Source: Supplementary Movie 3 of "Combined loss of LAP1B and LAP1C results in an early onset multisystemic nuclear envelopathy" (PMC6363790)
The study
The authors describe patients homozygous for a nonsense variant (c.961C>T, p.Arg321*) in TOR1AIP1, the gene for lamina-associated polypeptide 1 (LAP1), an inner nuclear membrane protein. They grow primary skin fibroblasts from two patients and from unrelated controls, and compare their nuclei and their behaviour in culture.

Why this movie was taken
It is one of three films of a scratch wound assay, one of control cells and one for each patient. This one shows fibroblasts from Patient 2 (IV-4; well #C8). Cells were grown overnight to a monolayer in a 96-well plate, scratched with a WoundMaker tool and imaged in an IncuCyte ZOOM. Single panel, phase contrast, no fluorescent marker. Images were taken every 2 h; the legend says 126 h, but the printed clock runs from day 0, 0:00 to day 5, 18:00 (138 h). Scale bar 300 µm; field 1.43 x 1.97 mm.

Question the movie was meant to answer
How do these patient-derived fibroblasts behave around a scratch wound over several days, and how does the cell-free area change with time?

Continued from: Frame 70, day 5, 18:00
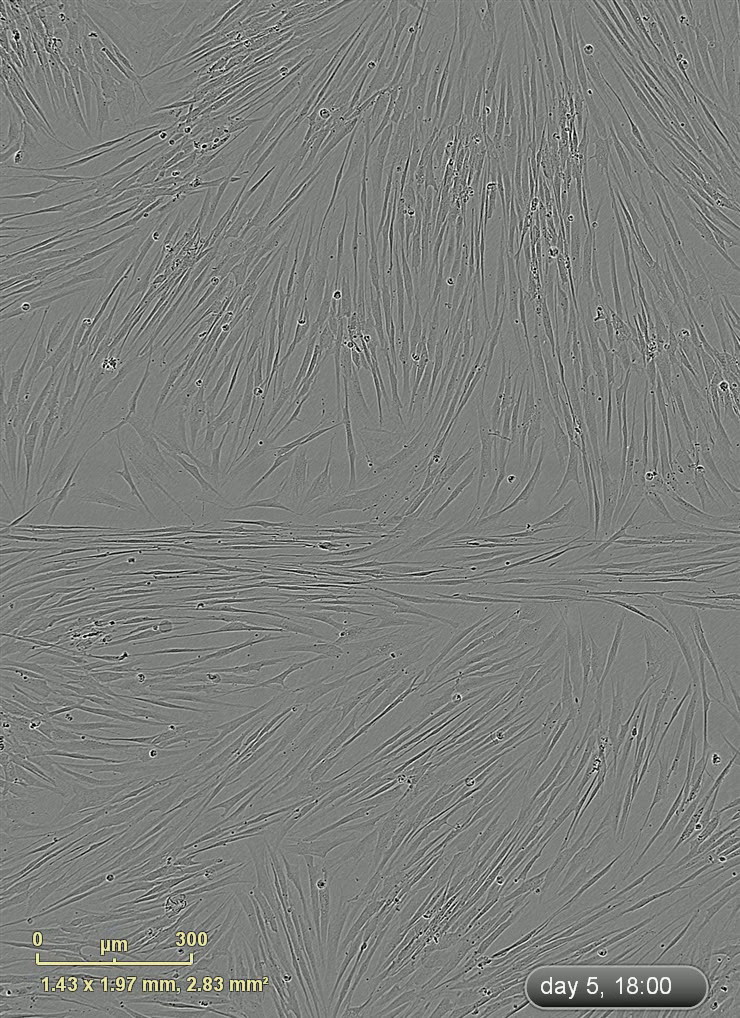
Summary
LAP1-mutant patient fibroblasts close this wound by spreading, migrating as individuals and probably dividing. The scratch frees border cells on one side; protrusion, adhesion and contraction then carry them inward, although phase contrast shows only the resulting shape and movement. Within 4 h, rolled-up clumps on one border re-spread, while a smaller clump opposite stays largely refractile. By 14 h whole cells advance from one border, while edge-parallel cells opposite must first turn, joining by 22 h. By day 1, 8:00, leaders occupy the centre, and by 14:00 they form files along the wound, with denser fronts still about 0.4–0.5 mm apart. Rounded cells and refractile pairs replaced by spindles suggest division from day 1. Through day 2, cells bridge files and borders while pockets remain. On day 3, the border arc breaks up, leaving slits. From about day 4, neighbours still slide and probably divide, but crowding and alignment probably limit reorientation, so little further closure occurs by day 5, 18:00.

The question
The movie answers the descriptive question clearly for this well. These cells enter as scattered leaders and axial files, later linked to the borders. The cell-free space is about 0.7 mm wide (about 1 mm² in this field) at the start. About 70% is left at 14 h, half at roughly day 1, 4:00, a third at day 1, 20:00, a quarter at day 2, 14:00 and a tenth by day 4, 0:00, with little change after. Exact values shift with how thin cells are counted. Closure is therefore uneven, early-weighted and nearly complete.

The control well starts with a similar gap and keeps pace to about 22 h, but then closes faster: about 20% is left at day 1, 20:00 and 11% at day 2, 4:00, against 35% and 30% here. Patient 1's well is slower still, reaching half only around day 2, 8:00, but it starts sparser. The films thus suggest that late filling, more than early migration, lags in Patient 2. Migration and division are mixed, and one well per donor cannot assign the lag to LAP1 loss.

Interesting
First, fibroblasts fill the centre as files along the wound, moving both ways. From day 1, 20:00 nearly all central cells lie along the wound here; in Patient 1's film many do, whereas in the control film they lie mostly across it. Axial travel may be why motile cells close this gap poorly. Tool tracks or residual matrix may guide them, but the cause is a guess. Compare scratches with barrier-made gaps, stain fibronectin, and test more donors.

Second, file and border cells still meet at steep angles on day 5, and a junction between streams deep in the clump-side monolayer stays nearly fixed from day 1. Orientation in both monolayers hardly changes from day 1, 14:00 to the end, and changes more in the control film. Crowded fibroblasts may behave like a liquid crystal, with stable boundaries between aligned domains. I am confident of the persistence, moderately of the explanation. Perturb actomyosin contraction or density.

Third, refractile clusters become more conspicuous in the arc-side monolayer by day 5, some round bodies never spread, and one cell stays part-rounded for about 8 h on day 3, then lengthens without visibly dividing. The first two may be dying cells or debris gathered by sliding neighbours; the last may be a delayed or failed mitosis. I am moderately sure the persistent bodies are not mostly mitoses, and any link to LAP1 is speculative. Use viability, caspase and DNA dyes with faster imaging, changed medium and LAP1 rescue.

